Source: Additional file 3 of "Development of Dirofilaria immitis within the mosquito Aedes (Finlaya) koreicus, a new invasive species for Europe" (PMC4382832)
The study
The authors test in the laboratory whether the mosquito Aedes koreicus can act as a host for the dog heartworm Dirofilaria immitis, a filarial nematode. Mosquitoes from a colony founded with larvae collected in north-eastern Italy were fed, through an artificial feeder, dog blood containing about 3000 microfilariae per ml. Mosquitoes killed on scheduled days up to 28 days after feeding, or found dead, were divided into head, thorax and abdomen, dissected in phosphate buffered saline, and examined under a microscope for parasite larvae.

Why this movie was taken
It is one of a set documenting the parasite larvae found in the mosquitoes. It shows D. immitis larvae in material from a dissected abdomen, in a single light-microscope view with no fluorescent marker. The worm-like bodies are the larvae; the dark masses and the scattered particles are not identified. Day after feeding, magnification, scale and frame interval are not given for this movie.

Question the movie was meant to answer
What do the parasite larvae in the abdomen look like, and what, if anything, do they do?

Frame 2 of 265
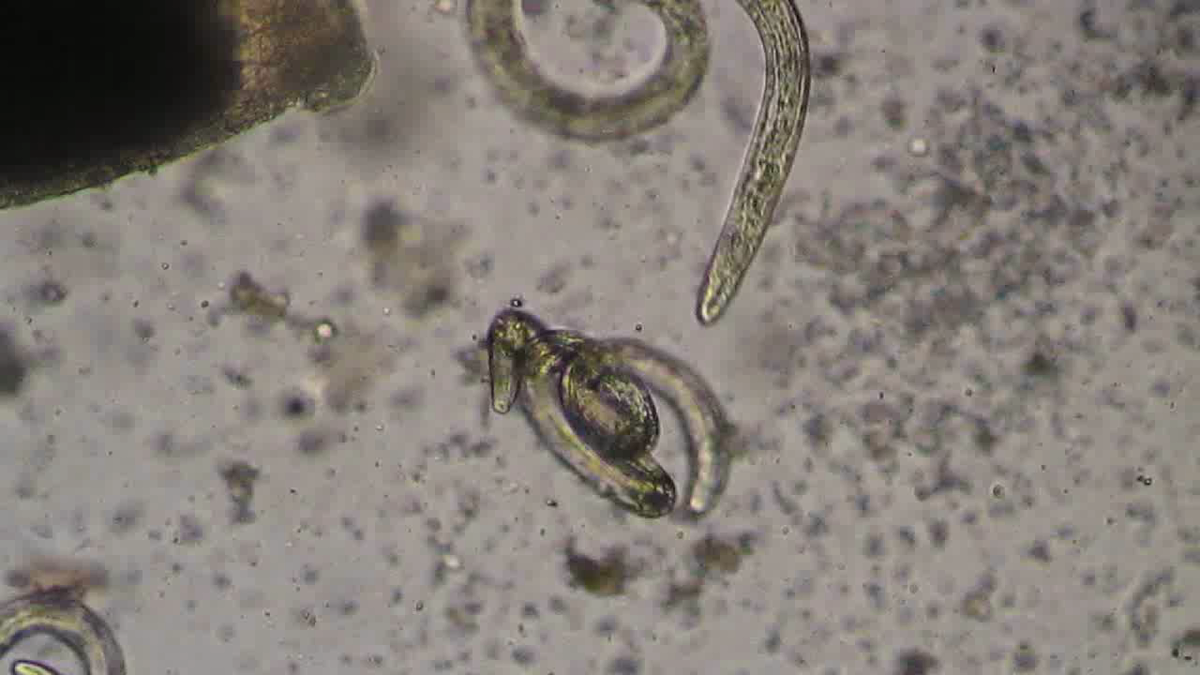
*Dirofilaria immitis* larvae are lying outside their host's tissues, in the saline around a dissected *Aedes koreicus* abdomen. In other competent mosquitoes, microfilariae taken up with blood leave the midgut and enter the cells of the Malpighian tubules, the insect's excretory organs. There they shorten into "sausage" larvae, moult twice, and emerge as slender, infective third-stage larvae that travel through the haemolymph to the head and mouthparts. Larvae in the abdomen therefore show whether this mosquito lets the parasite survive and grow, though transmission also requires later migration.

At least four bodies or body portions are in view: one folded tightly over itself, one in an open loop, one gently bent with a tapered end, and one curled at the field's edge. They are elongated and smooth-walled with granular contents, so they are probably past the sausage stage, but without a scale or a whole uncoiled worm I cannot separate second from third stage. The intact outlines argue against advanced degradation. The large opaque mass is possibly mosquito tissue, and the particles may be material released by dissection. Bending is how nematodes move, with longitudinal muscles working against a pressurised body cavity, but a still posture cannot prove life; the coming frames must show whether the larvae actively change shape.

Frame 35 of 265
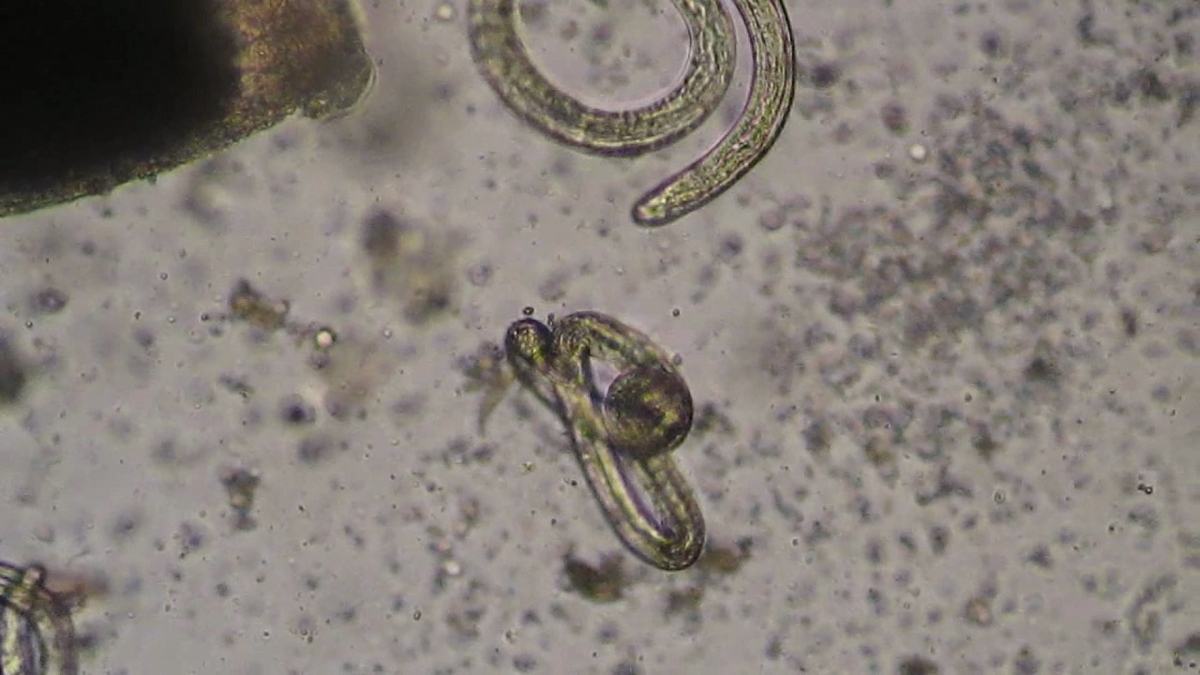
The larvae are alive: they bend by their own muscle contraction, which answers the question the still posture left open. The tapered end swings steadily from nearly straight into a curve beside the neighbouring loop, its tip crossing almost three body widths, while nearby particles hold their places. Saline flow would have carried those particles along. The folded larva curls its short tapered end out of sight on one side, slides its long pale limb back behind the coil on the other, and opens a hairpin at its lower bend.

In nematodes generally, muscle shortens along one side while the opposite side relaxes, and the pressurised body cavity and elastic cuticle turn that into a bend. Fine transverse creases now line the loop's inner side, probably cuticle buckling where that side is compressed. The folded larva reshapes without travelling, perhaps because fluid offers little to push against.

The loop briefly curls a tip of its own into view. The loop and tapered end run side by side and could be the two ends of one larva, so my count of four may be too high. Movement shows working nerve and muscle, but not infectivity.

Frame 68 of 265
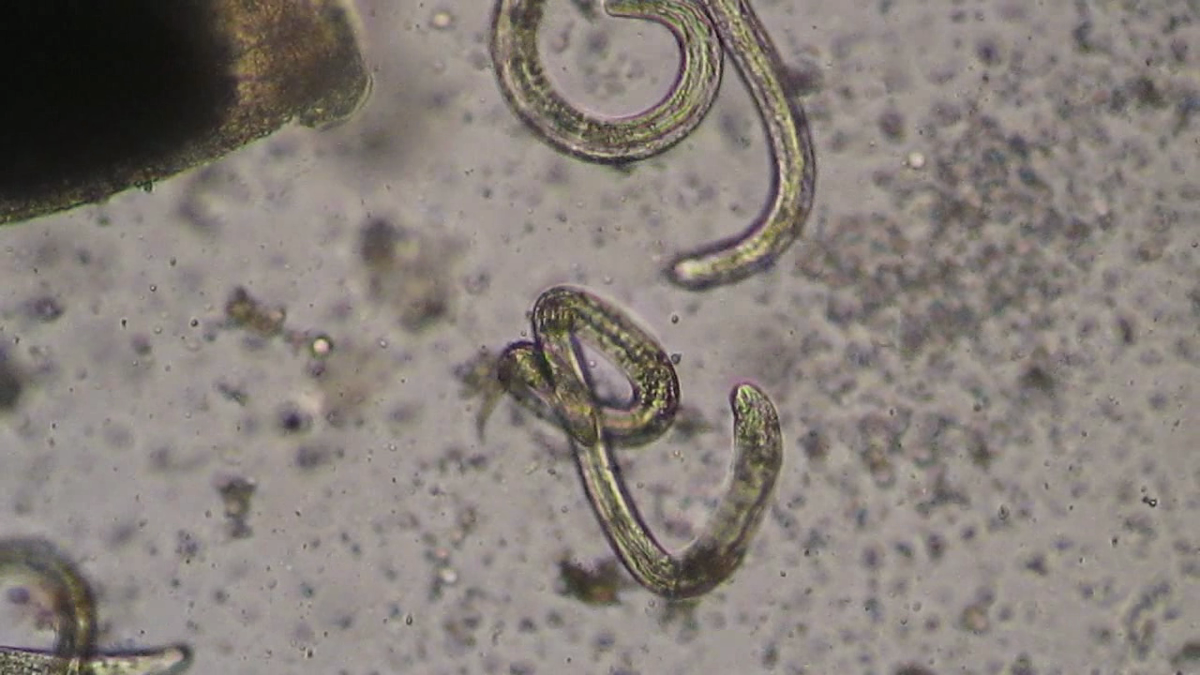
The folded larva frees one end from its own coil, showing that several body regions can bend separately. The dark round part inside its loop, probably the end curled toward or away from the viewer, shrinks and disappears. The rounded end then slips out quite suddenly, curves upward and nearly stops. Muscle probably relaxed the tight curl, with body pressure and the elastic cuticle helping it spring open once it cleared the overlying loop. The long limb that slid behind the coil earlier was therefore probably this end, tucked away rather than drawn in.

A narrower tip also shows briefly at the opposite side of the knot, probably the short end that curled out of sight before. With both ends seen, this is probably one whole, slender larva. That strengthens the case for growth beyond the sausage stage, without separating second from third stage.

The tapered end near the loop reaches farther into view and then holds its hook, and the loop again shows its own tip. The larva at the edge uncoils and extends an end. At least three bodies are thus active, but none has clearly travelled.

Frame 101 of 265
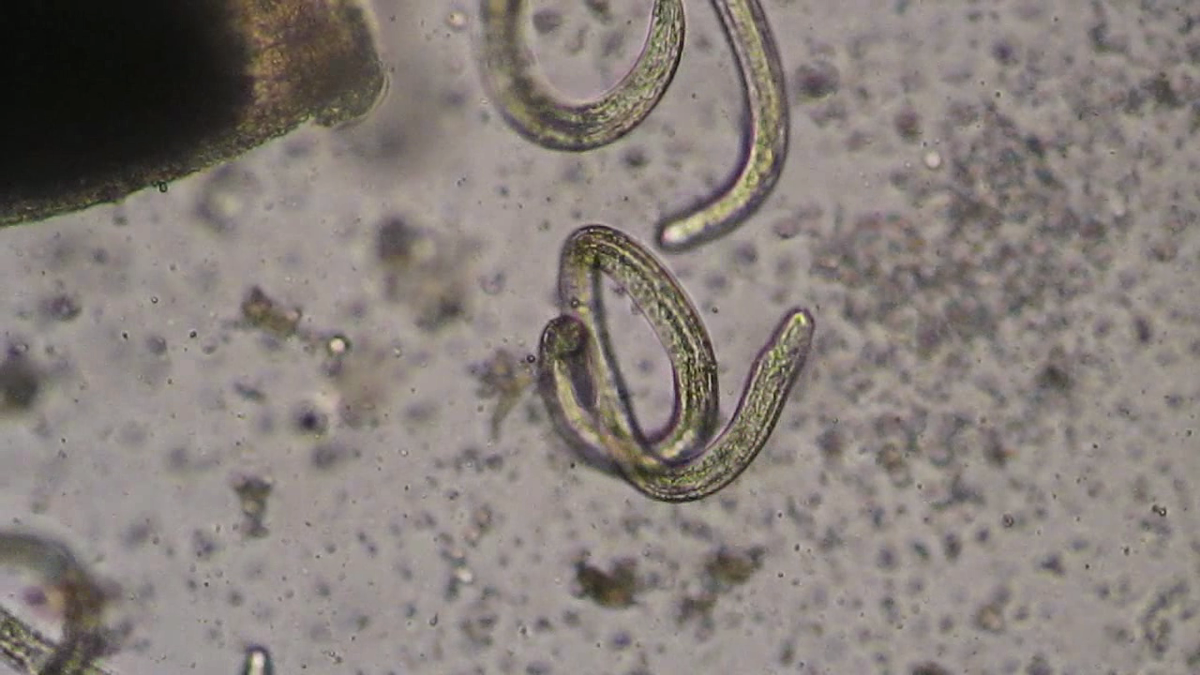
The coiled larva now rearranges its whole body, muscle along different stretches tightening or relaxing at the same time. The loop widens slowly, then faster near the end, while the limb between the crossing and the lower bend shortens. The body is thus sliding through its own crossing, feeding length into the loop without itself shrinking. The freed end straightens, while the opposite end sweeps inside the loop and withdraws into a tight hook, strengthening the reading of one whole larva.

Relative to nearby debris, which barely moves, the lower bend draws back by about two body widths and the top of the loop rises by one to two. Self-contact and drag probably gave some push, but this is repositioning rather than sustained crawling. A dark patch at the lower bend stays behind, so it was debris beneath the worm.

The upper loop first tightens, withdrawing its tip, and then opens again, while the neighbouring tapered end keeps its hook. The edge larva pushes its extended end farther out and dips it below the field's edge; the slim tip that rises nearby soon after is probably the same end, but could be another animal's.

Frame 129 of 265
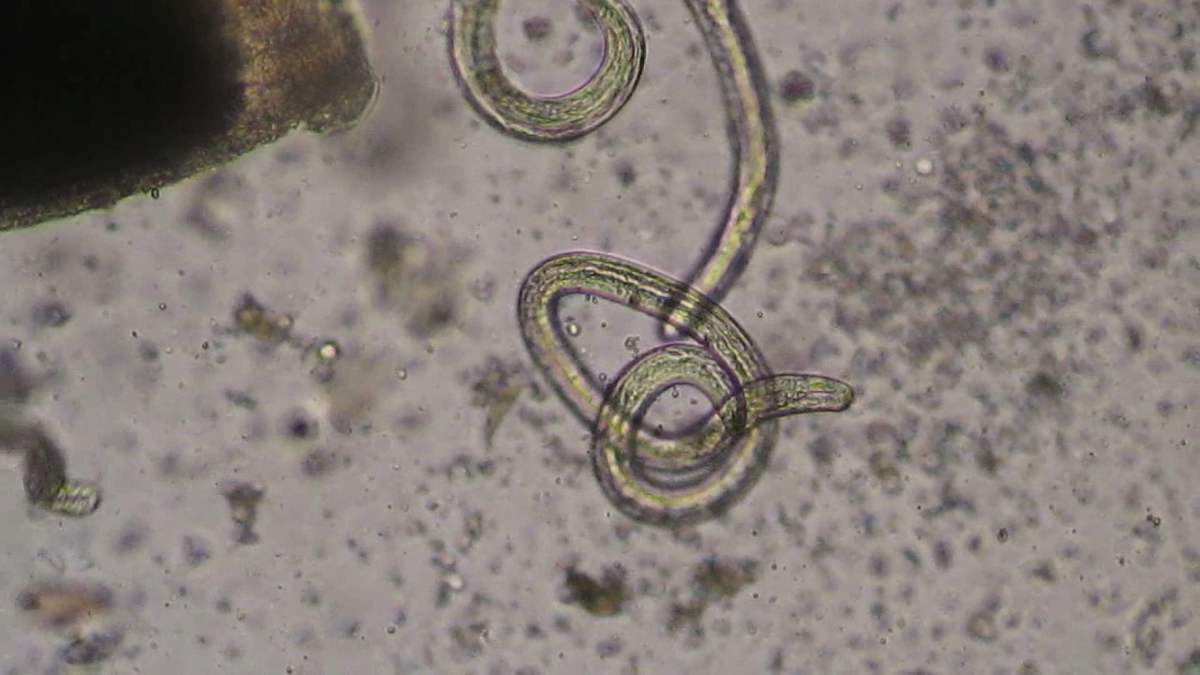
The coiled larva turns its hooked end into a full ring, again by bending different stretches of its body in different ways. The hook opens first, swinging its end across the inside of the loop until the crossing limb hides the tip; the ring then rounds out while the opposite, exposed end swings sideways. The stretch behind the hidden tip is nearly as broad as the adjoining body, so only the tip itself can be narrow. Nearby debris shows little net travel: the larva changes its pose, probably because smooth coils find little grip in saline.

The neighbouring tapered end straightens and reaches across the coil by about two body widths, its tip showing inside the larger loop. This is active extension, but overlap alone does not show contact or attraction. The upper loop closes, briefly reopens and closes again, consistent with alternating muscle activity. The edge larva folds into a tight hairpin, then flicks its pale tip outward. Activity is therefore sustained across several larvae.

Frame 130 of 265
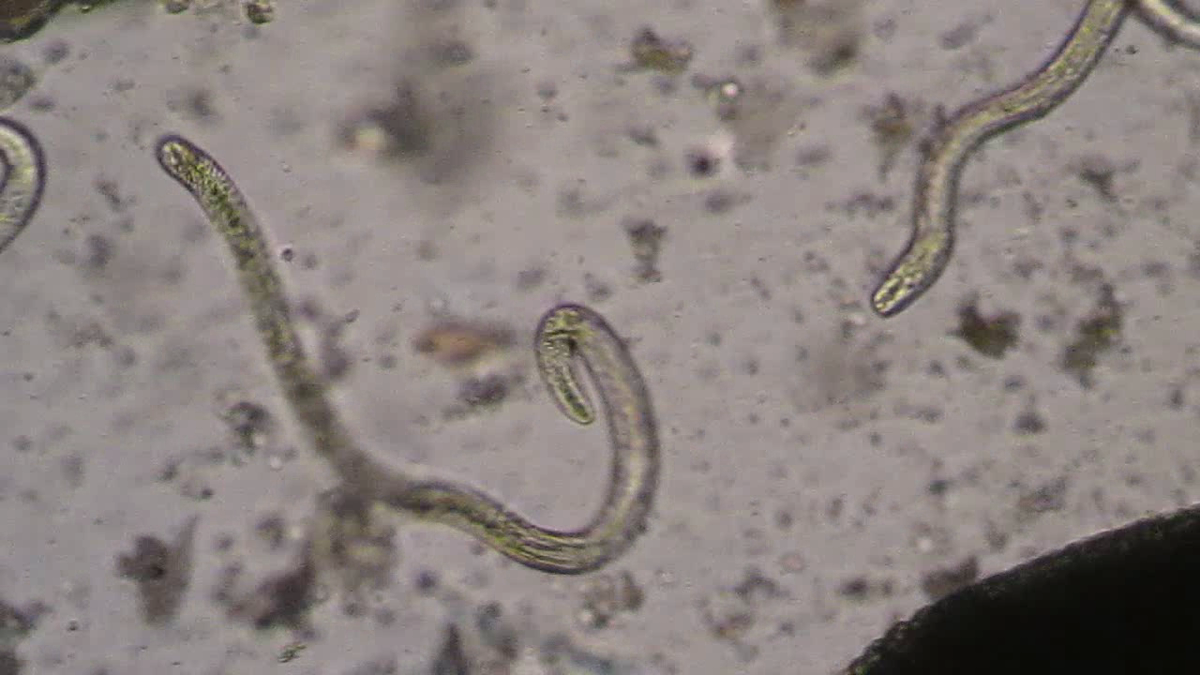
The larvae remain in the same patch of debris, but their postures have changed far too much for one frame. The view has moved and the recording has probably skipped some time, so I cannot judge speed or follow the motion between. The recognisable clumps keep their spacing, so flow did not rearrange these worms. Where the tight coil lay, a body now extends in a shallow wave to a blunt tip, and another crosses it at the field's edge. The coiled larva has therefore unwound or moved off, but I cannot say which body is its own.

A nearly whole larva is now in view, probably the former edge larva, with one end almost straight and the other hooked; a further larva shows only a curve at the opposite edge. If the two halves of the long one join through the blurred stretch beside the debris, it is roughly 25 to 30 times longer than wide, with its bends in depth uncounted. That slenderness strengthens the case for growth past the sausage stage and suits a late second or third stage. Different muscle tone along the body probably sets its mixed posture.

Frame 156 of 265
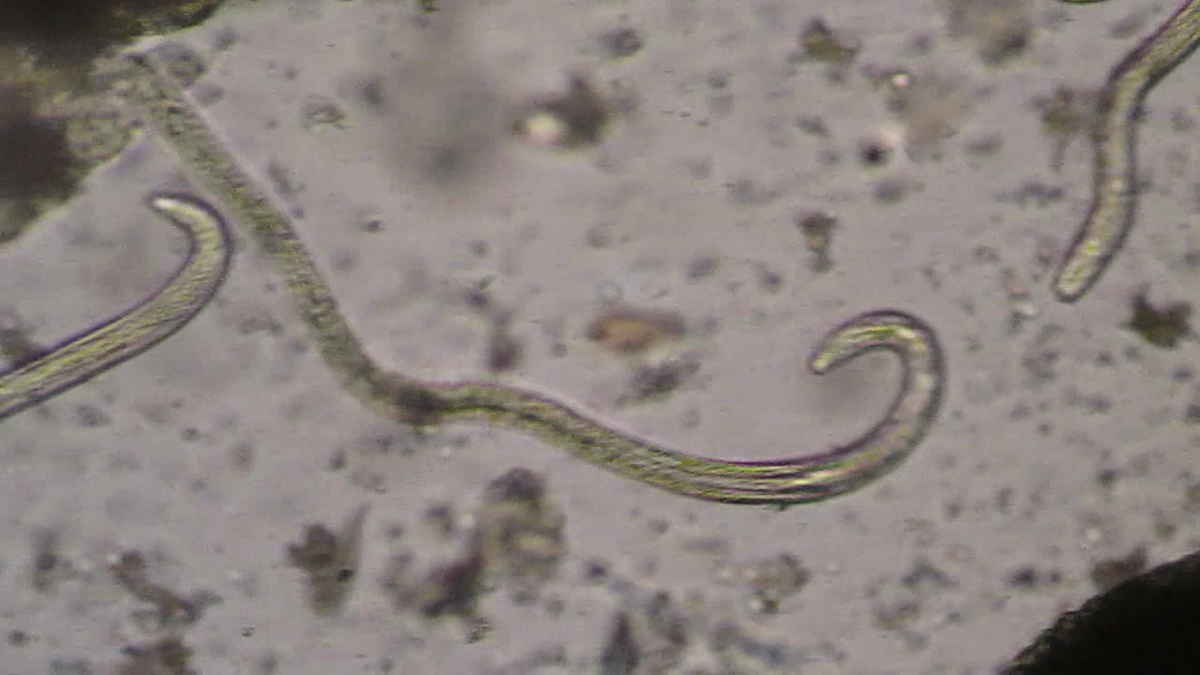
The most extended larva now straightens, relaxing or counter-contracting the muscle that held its tight hook. Little changes at first; then the hook opens to a wide curve while the far end slides out by about five body widths. That end reaches the dark, granular material, perhaps mosquito tissue, where its tip is lost. Overlap cannot tell entry or attachment from passing above or below it.

The ends move in opposite directions relative to fixed debris, so this is mainly uncurling, with some lengthwise sliding. The body leaves the clump that blurred its middle and comes to lie across another particle, which may give it slight purchase.

With its middle uncovered, the two halves clearly belong to one larva, about 30 times longer than wide. In two other *Aedes* species, larvae average only 10 to 11 times longer than wide at 7–9 days and about 35 times once full-grown (PMC5319011), so a third-stage larva is the likelier reading. Microfilariae are equally slender (PMC5319011), but the blunt far end seen before it reached the material does not suit one. The larva beside it shifts its hooked end modestly; the blunt-tipped larva barely moves, so activity is uneven. Much of the apparent drift is a moving view.

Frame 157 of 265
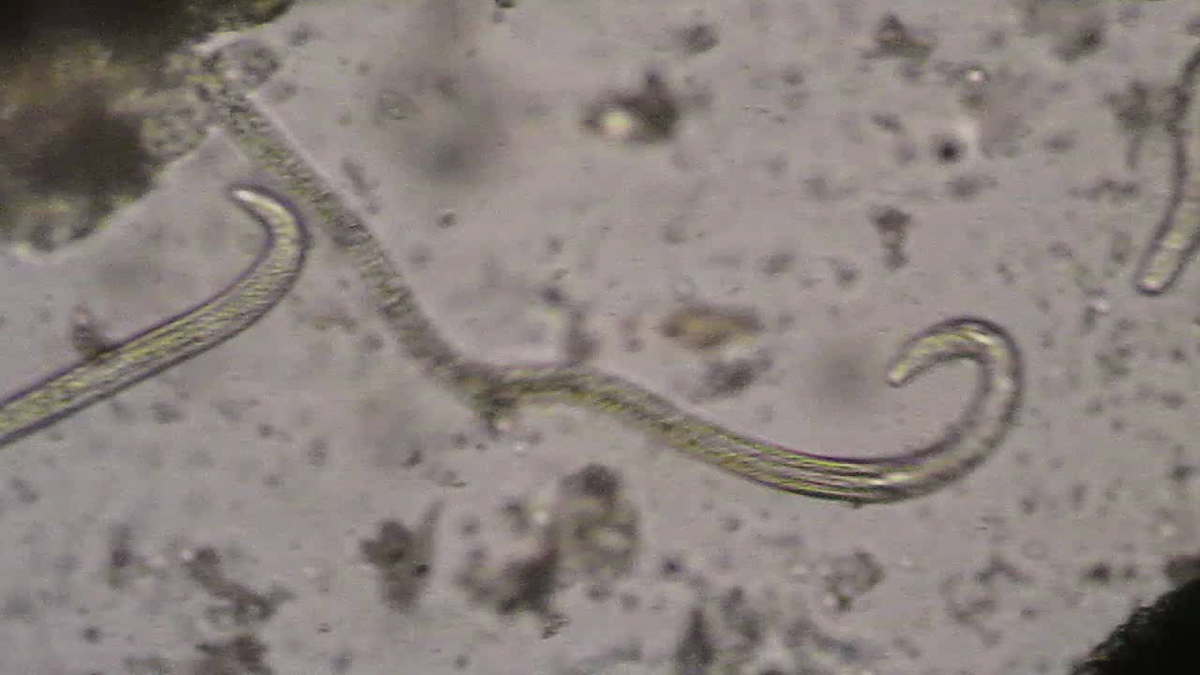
The long larva is making a small adjustment rather than starting a new manoeuvre. Its middle shifts sideways by roughly a third to half a body width, while its free end bends in a little more and keeps the open hook. Slight changes in muscle tone probably cause both. The particle beneath the middle keeps its place among the debris as the larva moves partly off it, so it was not stuck to the cuticle. That weakens my suggestion that it gave purchase.

The far end still disappears at the granular mass without clear advance, so entry remains unproven. The neighbouring hooked larva and the blunt-tipped one hold nearly the same postures. Most of the displacement is a moving view, and some time may have been skipped, so I cannot judge speed here.

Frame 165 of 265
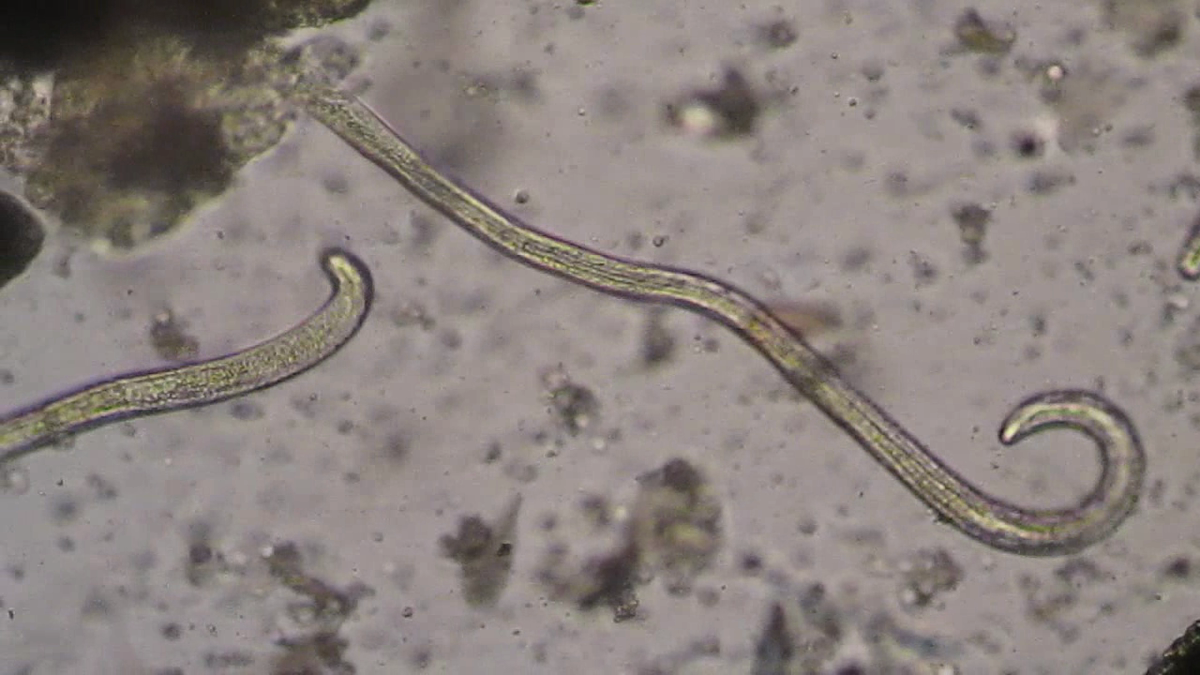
The long larva is straightening its middle while keeping its hook, so muscle along the trunk and at the end is working separately. The angular bend flattens progressively into a shallow wave, and the trunk sweeps sideways by about three body widths relative to debris. The small shift I called a mere adjustment now looks like the start of this straightening. Particles it crosses stay in place, so it probably passes over them with little grip.

Flattening a bend moves the ends apart, yet the hooked end shifts outward by one to two body widths while the far end stays near the granular mass. Tissue may be holding that end, but its tip could also be sliding unseen.

The neighbouring larva tightens its end into a short crook, and the blunt-tipped larva shifts slightly. Sharper focus reveals lengthwise lines in the long larva, possibly gut or body-wall structures, too indistinct to settle its stage.

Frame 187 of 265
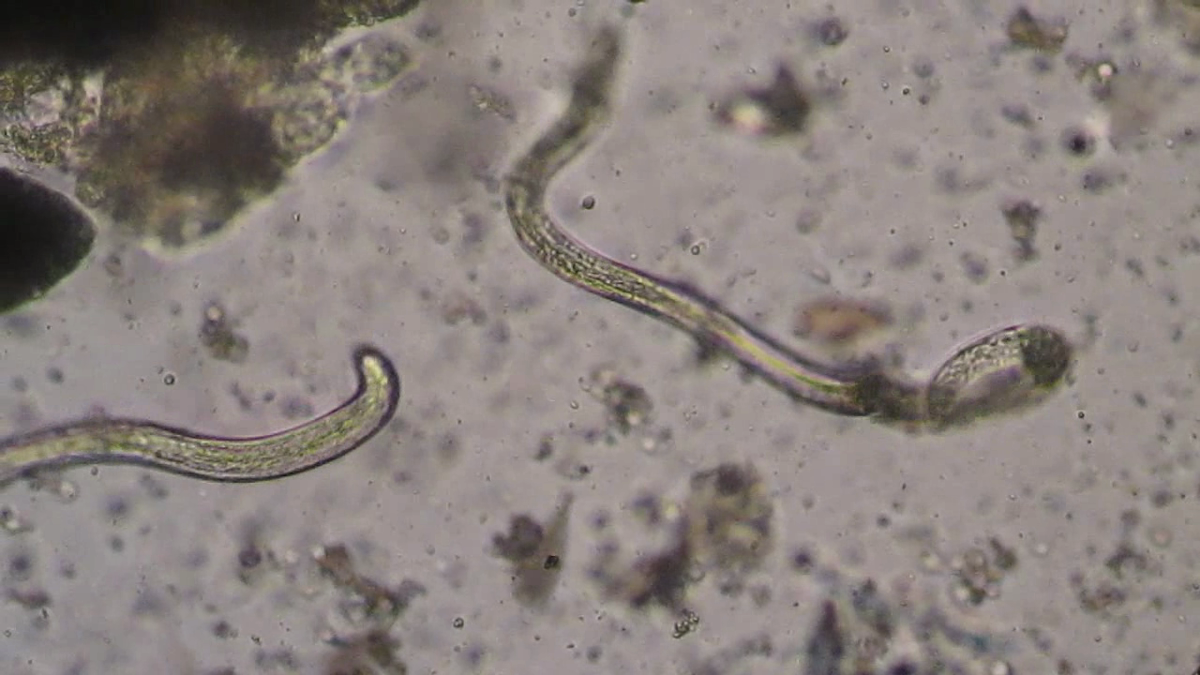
The long larva swings clear of the granular mass, so my suggestion that tissue held its far end now looks wrong, at least as a firm attachment. That end changes little at first, then sweeps about seven body widths relative to debris and finishes some five widths clear of the mass, with no visible strand dragged behind. It darkens and blurs as it leaves, probably tilting in depth, so it was probably lying over or under the mass, or only loosely caught.

The hooked end winds into a tight coil at about the same time, drawing the two ends closer together before the movement slows. Muscle at both ends is probably contracting while the trunk stays fairly straight. Both ends blur and the coil darkens where the body turns, so the larva is probably bending in depth as well as sideways. The apparent shortening is therefore coiling and tilt, not shrinkage.

The neighbouring larva opens its crook and arches its trunk, moving about two body widths past stationary debris. Both larvae remain active.

